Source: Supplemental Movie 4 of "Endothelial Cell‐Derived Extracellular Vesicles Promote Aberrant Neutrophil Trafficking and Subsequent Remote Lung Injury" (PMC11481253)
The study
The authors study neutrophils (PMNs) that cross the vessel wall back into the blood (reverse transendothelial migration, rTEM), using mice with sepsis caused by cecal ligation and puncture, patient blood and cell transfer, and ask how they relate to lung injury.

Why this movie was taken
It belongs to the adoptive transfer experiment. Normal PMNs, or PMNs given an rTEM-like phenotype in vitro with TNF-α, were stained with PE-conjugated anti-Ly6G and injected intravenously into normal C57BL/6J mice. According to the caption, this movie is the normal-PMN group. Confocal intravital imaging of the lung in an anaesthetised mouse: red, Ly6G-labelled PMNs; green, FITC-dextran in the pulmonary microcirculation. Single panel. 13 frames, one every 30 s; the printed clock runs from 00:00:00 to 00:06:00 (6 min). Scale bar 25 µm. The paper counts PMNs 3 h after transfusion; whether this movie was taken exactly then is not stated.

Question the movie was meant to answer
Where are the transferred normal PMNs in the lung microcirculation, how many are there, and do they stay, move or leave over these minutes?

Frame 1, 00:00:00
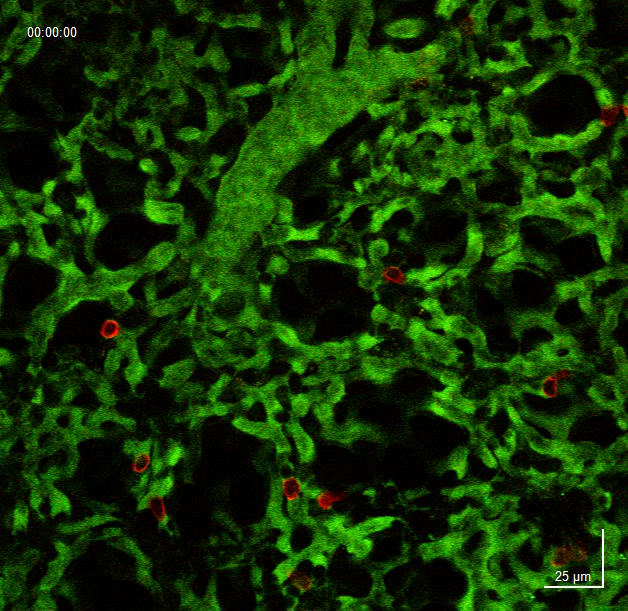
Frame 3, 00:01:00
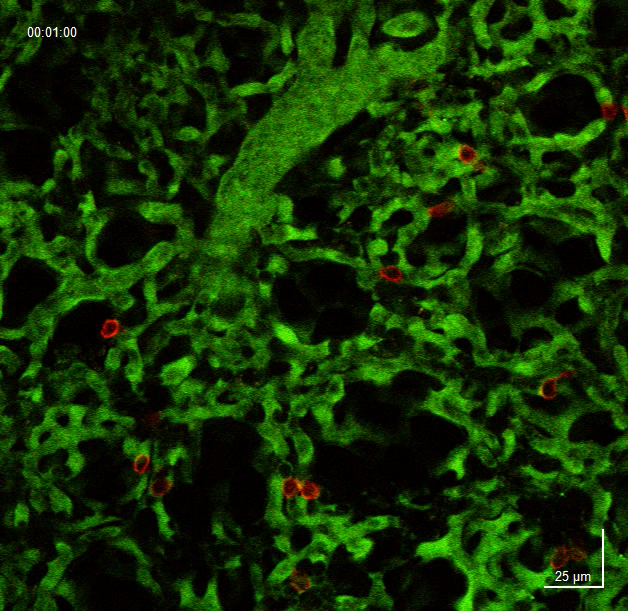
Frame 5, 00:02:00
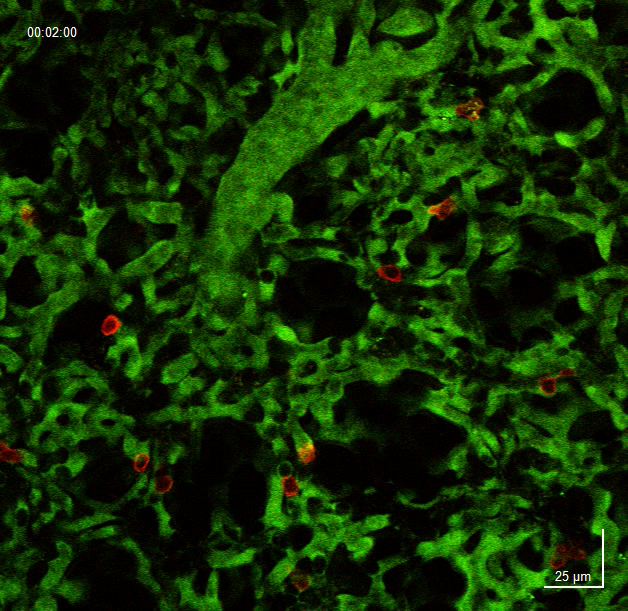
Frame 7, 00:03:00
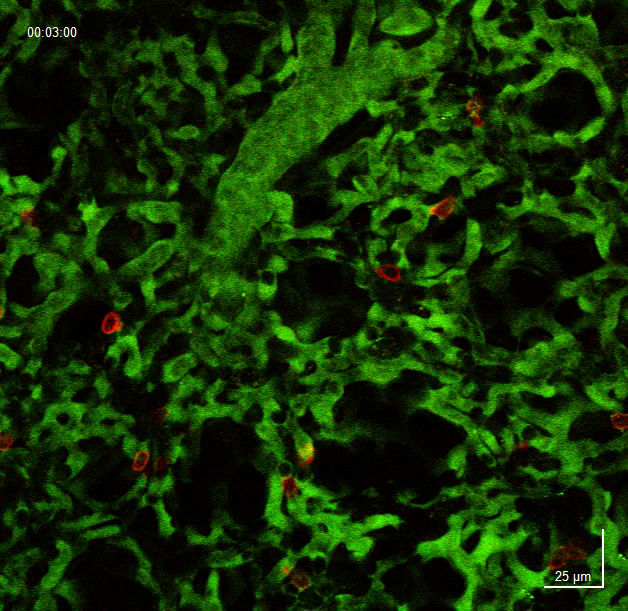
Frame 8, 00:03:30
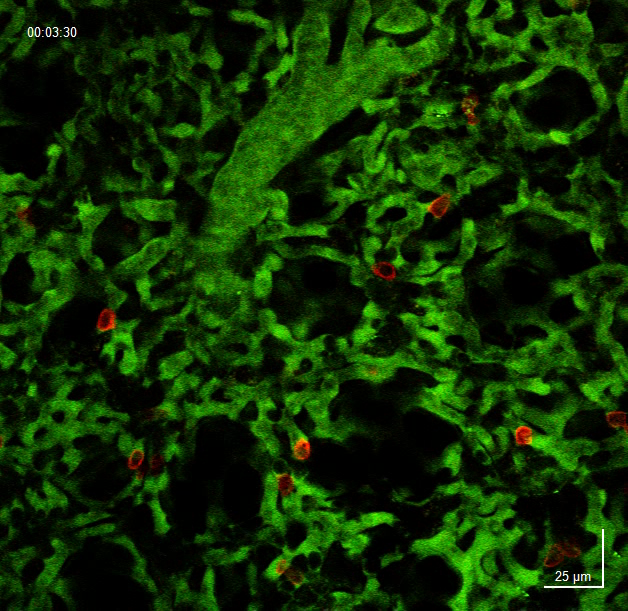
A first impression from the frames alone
One PMN may creep, touch a neighbour, switch between two sites twice, lodge and then advance: reversible movement within the capillary bed. Seen: a PMN approaches and touches a stationary PMN (0:00-1:30). A PMN lies in the segment about 15 µm away at 2:00, beside the stationary cell again at 2:30, and back in the segment at 3:00. It stays lodged to 4:30, then moves on about 18 µm by 6:00. The two sites look mutually exclusive: when one is filled the other is empty. Inference: this fits one cell making a reversible two-site excursion before passing, which one-way flow would not produce. Reversing septal pressure, intermittent crawling, or two cells alternating in focus could each explain it. If it is one cell, normal PMNs already back-track inside vessels, which matters when reverse movement is used to define an rTEM phenotype.

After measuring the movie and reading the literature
A neutrophil probably backtracks once in lung capillaries
In one event among about ten white blood cells per frame, two spots 15 µm apart in a mouse lung capillary took turns holding a cell, most simply one cell stepping forward, back and forward again, but pictures 30 seconds apart cannot prove it was the same cell.

Neutrophils pass through lung capillaries by stopping and starting. The question is whether one transferred normal PMN went backwards on the way. First, the limit: the test that would decide it, following one cell between two places, cannot be run on single-plane frames 30 s apart. This is one event, in a field averaging 10.5 PMN detections per frame.

The sequence itself is in the pixels. A PMN moves leftward and stops beside a stationary PMN by 1:00. At 2:00 that place is empty and full of dextran while a PMN lies in the capillary segment 15 µm above. This reverses at 2:30 and again at 3:00 (red at the right site 91, 2, 88, 3; segment 3, 110, 2, 72, frames 4-7). The segment stays occupied to 4:30, then the cell stretches and advances 18 µm.

No frame is repeated, and frames 5 and 6 fit better in their printed order, though by the weakest margin of 10 pairs. With both sites masked, the surround does not alternate (index -0.002 against 0.82 at the sites). Against this, dextran in a control patch and in the gap between the sites also varies in those frames, and the segment cell overlaps dextran by 34% and 54% in frames 5 and 7. A local depth change is therefore unlikely, but not excluded.

I put one cell making a return trip at about 65%, and two cells following one route at about 25%, since other PMNs come and go within a frame or two. Size, brightness and shape do not settle identity. The cause is untested. Fifteen micrometres in at most 30 s is fast for crawling, which leans towards reversing local flow (inference).

The 15 µm swap was not clearly found again in five other movies. Smaller shifts that look reversible appear in one inspected cell each in the sham movie (about 5 µm) and the CLP movie (7-9 µm after drift correction), with their own identity doubts. Neither belongs to the transfer group; the crowded movies were not resolved.

The paper's Figure 3 and supplement count PMNs per field and do not describe direction. Its rTEM evidence rests on passage through the subendothelial space and on ICAM1, so luminal back-tracking would not undermine that definition. The nearest paper I opened reports crawling against flow in vitro; in vivo outside lung it was uncommon, and lung neutrophils are known to crawl and tether. What is left as new is one possible two-site return in a lung capillary: a modest example of known behaviour.

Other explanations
Two or more PMNs in sequence on one route, each moving one way (about 25%). For: 30 s sampling; PMNs appear and vanish in 1-2 frames here (for example (29,542) frame 2; (439,529) frames 8-9, where a fainter detection lay at (436,532) in frame 2); 2 of 16 vacated sites were refilled one frame later, at least one of them this event. Against: the first cell must leave unseen within 30 s while a second arrives at the same place.
Local depth change of two fixed cells (about 7%). For: control patch and gap dextran also vary; red-dextran overlap in frames 5 and 7. Against: masked surround index -0.002; left PMN steady; the vacated site becomes plasma-filled.
Frame order error (about 3%). Against: printed clock and tile correlations; for: the margin is the weakest of 10 pairs.
Whole-region tissue motion: against, left PMN and adjacent ring stay put. Reversing septal pressure is a possible cause of the one-cell reading, not a rival.

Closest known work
Nearest opened: PMC10503216: in vitro, 50% of neutrophils crawling 20 µm or more on inflamed endothelium went against flow, needing ICAM2. Same: luminal movement against flow; differs: in vitro, not lung, no two-site return.
PMC4007766 (opened): in vivo crawling predominantly with or perpendicular to flow, few cells against. Differs: not lung.
PMC8089477 (opened): lung neutrophils at steady state crawl, tether or adhere; cites capillary transit times from 2 s to 20 min. No back-tracking in the passages read.
PMC13419584, PMC12126238 (opened by keyword): lung capillary deformation and motility; no reversal passage found. PMC12077900: abstract only.
Left as new: only the two-site return in a lung capillary, if it is one cell.

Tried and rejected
Duplicate or spliced frames; swapped frames 5/6; regional focus alternation; rigid drift. Red-pattern fingerprint (right site frame 4 v 6, r = 0.94; segment frame 5 v 7, r = 0.89) rejected as proof of identity because vessel shape alone could give it. Vacate-and-return detector: finds this event and flags 2 (Movie 5), 4 (Movie 1), 5 (Movie 3) and 85 (Movie 2) candidates; inflated by crowding, no shuffled null, so used only to choose cases. Not possible: identity tracking, volumetric depth check, breathing phase, flow direction.

